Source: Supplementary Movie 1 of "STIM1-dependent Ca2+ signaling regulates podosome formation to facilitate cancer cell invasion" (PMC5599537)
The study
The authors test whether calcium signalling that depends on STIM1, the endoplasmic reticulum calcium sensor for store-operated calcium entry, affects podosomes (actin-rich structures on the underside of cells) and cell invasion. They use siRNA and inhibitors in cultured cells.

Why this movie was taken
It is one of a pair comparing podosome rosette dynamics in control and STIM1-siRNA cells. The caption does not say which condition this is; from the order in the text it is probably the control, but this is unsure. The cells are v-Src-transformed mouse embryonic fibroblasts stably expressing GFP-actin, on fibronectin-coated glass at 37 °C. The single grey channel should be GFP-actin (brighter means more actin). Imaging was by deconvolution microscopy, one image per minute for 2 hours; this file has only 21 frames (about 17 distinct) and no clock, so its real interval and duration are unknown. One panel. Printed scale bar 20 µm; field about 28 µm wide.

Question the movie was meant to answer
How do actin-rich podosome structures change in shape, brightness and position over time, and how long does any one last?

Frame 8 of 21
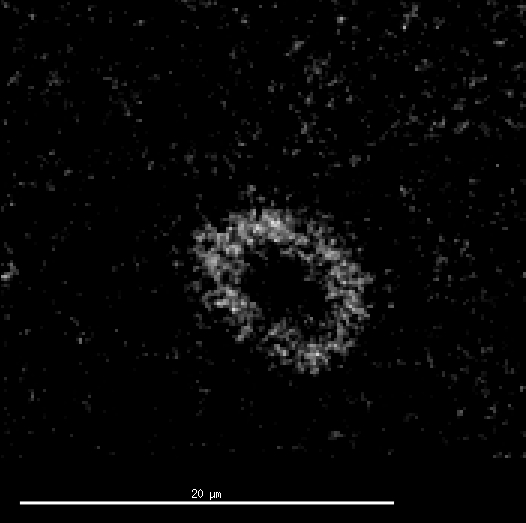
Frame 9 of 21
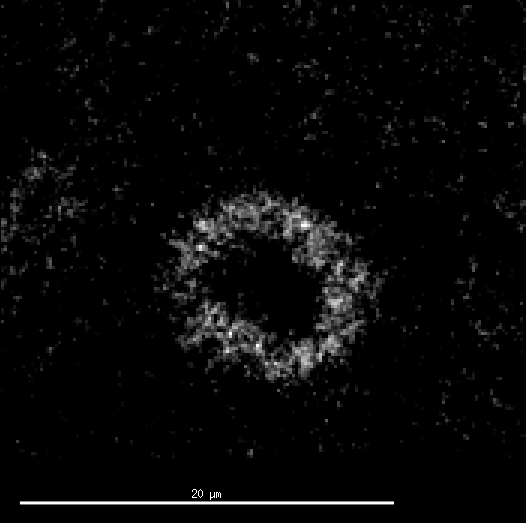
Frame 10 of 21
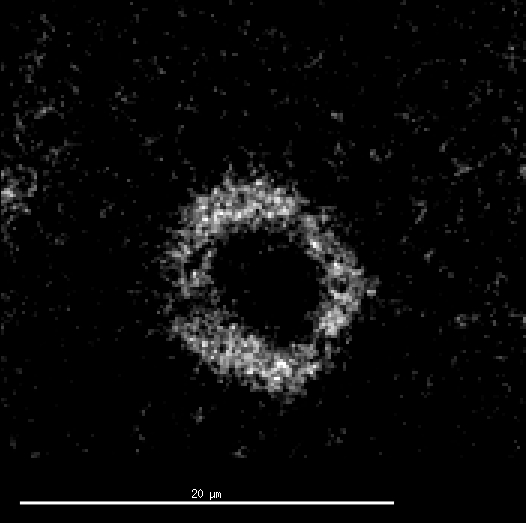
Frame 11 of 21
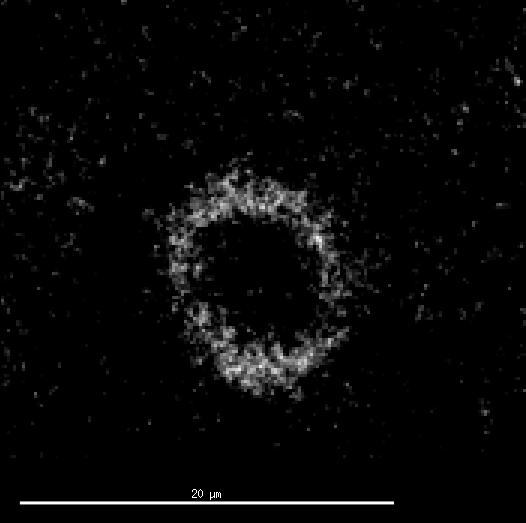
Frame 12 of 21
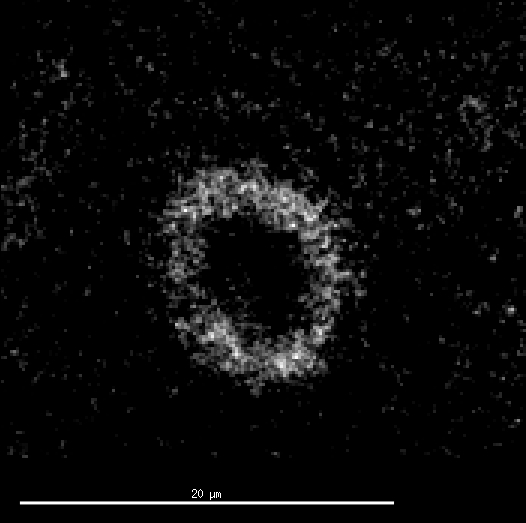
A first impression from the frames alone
The rosette shrinks by one-sided retreat: the leading margin stays nearly fixed while the older side is vacated. The notes call the shrinkage contraction from nearly all sides. Followed over the whole movie, it is strongly polarised. In frames 8-10 the birth-site flank holds still while the other sides advance. From about frame 10 that flank retreats almost steadily, by roughly 4 µm by frame 17, and the adjoining trailing arc withdraws by several micrometres more by frame 20. The two leading margins stay within about 1-1.5 µm of one place through frames 11-17, and one of them still bounds the last remnant in frame 20. By frame 17 GFP-actin has largely left the birth site. The assembly therefore grew away from its origin and then dissolved toward its advanced side. Inference: a front-rear polarity, such as graded Src signalling, adhesion, used-up matrix or podosome age, may persist through both growth and death, with the oldest ground lost first. Positions are estimates by eye, and slow cell or stage movement could add to them.

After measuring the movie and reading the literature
Actin ring vanishes from one side, not centrally
In two of two movies a ring of actin-rich adhesions disappeared off-centre, from one side, rather than collapsing to its middle as the paper's Methods say, but only one of the two lost the side where it was born first.

A podosome rosette is a ring of actin-rich adhesions that assembles, persists and dissolves. The first reader said this one shrank from the side where it was born while its far side stayed put. The wider claim fails its repeat: in the one other movie the birth side is not lost first. Within this movie the observation is confirmed.

The rosette appears at right (frames 2-6) and grows leftward into a ring by frame 8. The right edge holds at 19.7 µm through frame 10 and retreats to 15.6 µm by frame 17; the bottom retreats from 21.1 to 12.8 µm by frame 20; the left and top stay within 1.0 and 1.3 µm over frames 11-17. A relative threshold, insensitive to fading, gives about 7 µm of loss at lower right and none at upper left between frames 10 and 20. Drift could not be measured here.

The inference of a lasting front-rear polarity is not supported as a rule. In this rosette growth and death directions differ by 27-73°. Top and bottom gained actin together but were lost five frames apart, and arrival hardly predicts loss (rho -0.01 or 0.17). In Movie 2, which matches the siSTIM1 strip of Fig. 7b, birth is at the top but left and lower-left sectors go first; birth side and opposite side go together, and directions differ by 31-105°. Its front advances about 10 µm instead of staying fixed. With two movies, chance alignment is not excluded (0.10-0.21).

What remains is narrower: in 2 of 2 movies the rosette ends off-centre. In Movie 2 this is motion relative to the substrate, since a speck outside the cell stays within 0.25 µm. The printed siControl strip agrees by eye, though its first gap is not on the birth side. The paper's Methods instead describe collapse toward the ring's centre, and Figs 6 and 7 plot frequency, types and durations only. Suppl. Fig. S3 shows actomyosin at part of the rim in fixed siSTIM1 cells, which cannot test order in time.

The cause is untested: actin is the only label, so carriage by the cell, adhesion, matrix and Src activity are not separated. Moving rosettes with polarised myosin are known, though linked to fission, and rim treadmilling is established. I found no report linking birth side to loss side in open papers, and these data do not establish it. This is a modest new case of known rosette motility.

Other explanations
1. Persistent polarity from birth to death (first reader's inference). For: main movie, birth flank first or joint first to go. Against: Movie 2, 27-73° mismatch in the main movie. About 0.12.
2. Chance alignment of growth and retreat in one rosette. For three random directions, alignment as good as illustrative angles has probability 0.02-0.07, but that counts the by-eye printed panel; the two movies alone give 0.10-0.21. Not excluded; about 0.5 as account of the birth-side match.
3. Symmetric collapse plus drift, or carriage by the moving cell or cortex. For: main-movie drift unmeasured; Movie 2's rosette moves bodily. Against: stage drift is excluded in Movie 2. Stage drift about 0.1 in the main movie; carriage about 0.25.
4. Strict age-ordered loss. Against: equal-age top and bottom lost five frames apart; rho -0.01 and 0.17. About 0.05.
5. Ordinary treadmilling, outer-rim gain and inner-rim loss: likely the local mechanism, but radial, so needs a side bias.
6. Threshold or fading artefact: absolute and relative thresholds agree. Below 0.03.

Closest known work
Nearest: PMC5765046 (opened in passages), Src-transformed NIH3T3. Same: moving rosettes that leave their origin; polarised myosin light chain. Differs: motility is tied to fission, non-fission rosettes stay near their birth site; the passages read do not describe the side of disassembly. Left as new: single non-dividing rosettes ending off-centre, in two movies.
PMC3857171 (opened in passages) and PMC4382279 (opened in passages), Src MEFs: outer-rim assembly and inner-rim disassembly; radial, no side bias. PMC4382279 also says 15% of control cells have moving or disorganising rings over 30 min.
PMC5773524 (opened in passages), NIH-Src: invadosome motility needs liprin-α1; no birth-to-loss geometry in the passages read.
PMC5979552 (opened in passages): crescent sealing zones in migrating osteoclasts; different structure.
PMC4370635 (not opened; abstract): rosettes expanding as waves.

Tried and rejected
My first draft said that Movie 2 also vacates its birth side first; the sector and angle test in a check contradicts this and the claim is withdrawn. Main-movie background registration: inconsistent shifts. Half-maximum segmentation of the main movie broke the ring in frames 11, 13, 14. Low thresholds in Movie 2 merged rosette and cell, so its arrival-loss rho of 0.50 and the accompanying gradients there are not used. A second speck in Movie 2 could not be tracked. Age ordering: not supported. Main movie as the Fig. 7b control rosette: rejected by eye, as it fills in while the printed one opens into a C. Measuring the Fig. 7b panels: image not available to the script.

